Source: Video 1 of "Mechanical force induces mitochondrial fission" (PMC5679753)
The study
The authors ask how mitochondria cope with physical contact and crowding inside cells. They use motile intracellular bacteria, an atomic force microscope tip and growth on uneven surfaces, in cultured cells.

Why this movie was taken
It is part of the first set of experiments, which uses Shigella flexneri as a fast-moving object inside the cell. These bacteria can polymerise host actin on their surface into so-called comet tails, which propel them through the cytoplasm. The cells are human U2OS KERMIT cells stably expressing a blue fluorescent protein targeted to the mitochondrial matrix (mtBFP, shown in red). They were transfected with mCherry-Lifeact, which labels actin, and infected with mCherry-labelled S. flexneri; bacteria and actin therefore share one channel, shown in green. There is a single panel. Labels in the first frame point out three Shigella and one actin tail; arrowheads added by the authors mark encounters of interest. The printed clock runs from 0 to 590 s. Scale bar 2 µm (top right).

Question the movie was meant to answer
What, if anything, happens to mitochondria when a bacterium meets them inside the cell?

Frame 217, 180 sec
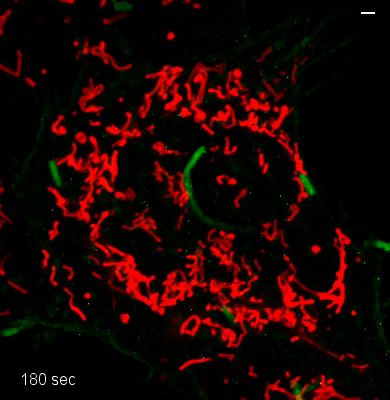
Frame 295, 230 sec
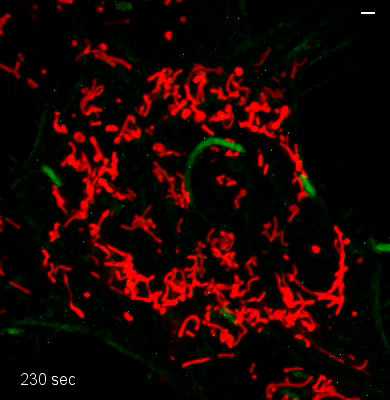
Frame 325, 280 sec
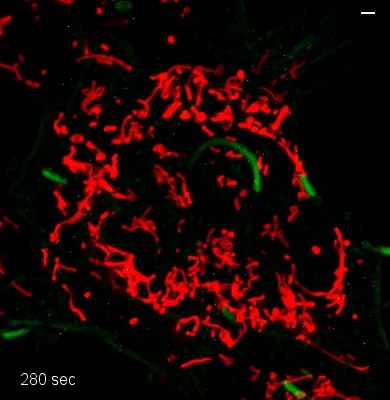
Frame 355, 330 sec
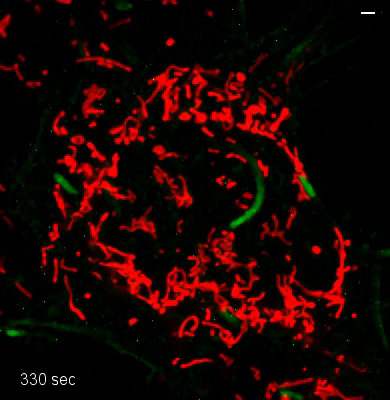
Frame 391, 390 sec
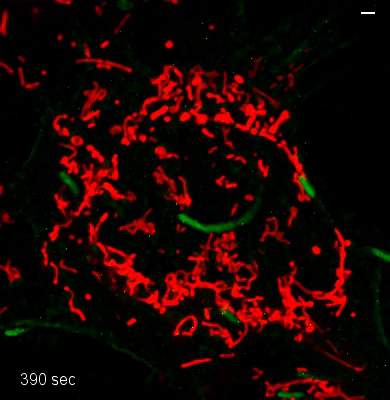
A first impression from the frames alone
A head-on crossing splits the mitochondrion's matrix signal at the contact site, and the two products then behave separately. Seen: the upright arm bows around the front pole at 210 s while still continuous. By 220-230 s matrix signal lies on both flanks of the bacterium with background signal between. No bridge returns after the tail clears, and by 360-390 s the outer piece has joined another strand. Inference: local mechanical strain triggered or completed a real division, by membrane rupture or by recruiting Drp1 to a force-made constriction. This is the best candidate answer to the movie's question. The match in time and place (contact to gap within about 10-20 s) is hard to ascribe to chance, but it is one event and spontaneous breaks occur in the same cell.

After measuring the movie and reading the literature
Bacterium splits a mitochondrion labelled "pushed aside"
In one cell, a bacterium hits a mitochondrion and within 10 seconds its interior fluorescence is in two pieces that do not reconnect before the movie ends; the authors show this collision as a mitochondrion making way, although collision-triggered division is their paper's main result.

As the bacterium circles through this cell it meets a small hook-shaped mitochondrion head-on. At 210 s the upright arm is bowed but continuous: the dimmest point joining its ends is 166 of 255. Ten seconds later it is 10, then 0-4 until 380 s, the level of empty cytoplasm, and it never exceeds 27 up to the end at 590 s. Signal is conserved: 17.6-19.8 thousand units before, 18.9 thousand in two pieces after. The gap outlasts bacterium and tail. The first reader's observation is right.

The count is small: one cell, four marked encounters. Two open such a gap within one frame; two only deflect tubules. The second gap, at 430 s, also conserves signal, but its bottleneck climbs again at 570-590 s, so only one of four is lasting.

Chance is unlikely but not excluded. Uncontacted objects gave ten persistent splits of any depth in 1,896 object-intervals, one of them deep. Repeated with arrowheaded objects included, the census recovers our event after a relaxed overlap rule, and one other deep split away from the bacterium.

Whether membranes divided cannot be tested here: there is no outer-membrane marker and no DRP1. The strongest warning is Video 3, without DRP1. There one measured crossing makes an equally dark gap (123 to 3-12) for about 40 s, and the tubule then refills to about 108-120. A dark gap therefore reports expelled matrix and can be reversible. What distinguishes our event is 370 s without reconnection and separate behaviour of the pieces. I infer fission, with its moment unknown; that it used DRP1 is inferred from the paper's knockouts (0 of 50). Rupture by force alone is unlikely. A persisting matrix-free thread, as in Fig 5G-H, remains possible.

The general finding is the paper's title result, and this event is printed as Fig 1A box 2, where text and legend present it as displacement. Videos 2, 4 and 15 show collision-linked splits by eye; in Video 2 and Fig 4D thinning comes first. The nearest papers opened beyond it show Shigella fragmenting mitochondria and pulling force making matrix-free segments before fission. What is left as new is small: a showcase of harmless displacement contains one lasting split, and perhaps a second, with matrix separation faster than the reported one to five minutes to fission.

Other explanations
1) Matrix-free outer-membrane thread persisted, no fission: about 12%. For: the equally dark Video 3 gap recovered; Fig 5G-H shows matrix-negative tubes with a continuous outer membrane. Against: no reconnection for 370 s.
2) Immediate mechanical rupture without DRP1: about 5%. For: matrix separation within 10 s. Against: the paper reports 0 of 50 fissions in knockout and 0 of 19 in knockdown cells.
3) Chance spontaneous division: about 3%. For: one deep split elsewhere in the same movie, 10 of any depth, 4% per 5 min in the paper. Against: coincidence in time and place with the pole.
4) Overlay, focus or display: about 5%. For: compressed merged movie, tubules can go above or below. Against: conserved signal and a gap outlasting green.

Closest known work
PMC5679753 (opened; source, nearest): same phenomenon, collision-induced DRP1-dependent fission. Left as new: only that this particular printed 'pushed aside' example contains a lasting split, with matrix separation inside 10 s.
PMC4931556 (opened in passages): actin-polymerising Shigella fragment mitochondria; measured by length, no single-collision event in the passages read.
PMC10998583 (opened in passages): pulling force causes DRP1/MFF-dependent fission and can create matrix-excluded segments; force from kinesin, not a bacterium.
PMC11633497 (abstract only): Listeria toxin-driven transient fission; not contact.

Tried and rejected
Bacterium or tail hiding red signal (gap persists without green). Focus loss (signal conserved). Repeated frames inflating duration (unique clock frames only). First trace of the Video 3 tubule failed, its anchors lay on the network below; redone with a mask. Inner-piece gap at 370-390 s and 550 s: not counted, its dip comes and goes before the second contact. Second encounter as a certain division: withdrawn, bottleneck rises again at 570-590 s. Census: the event needed a relaxed overlap rule to be recovered, so the rate is rough.

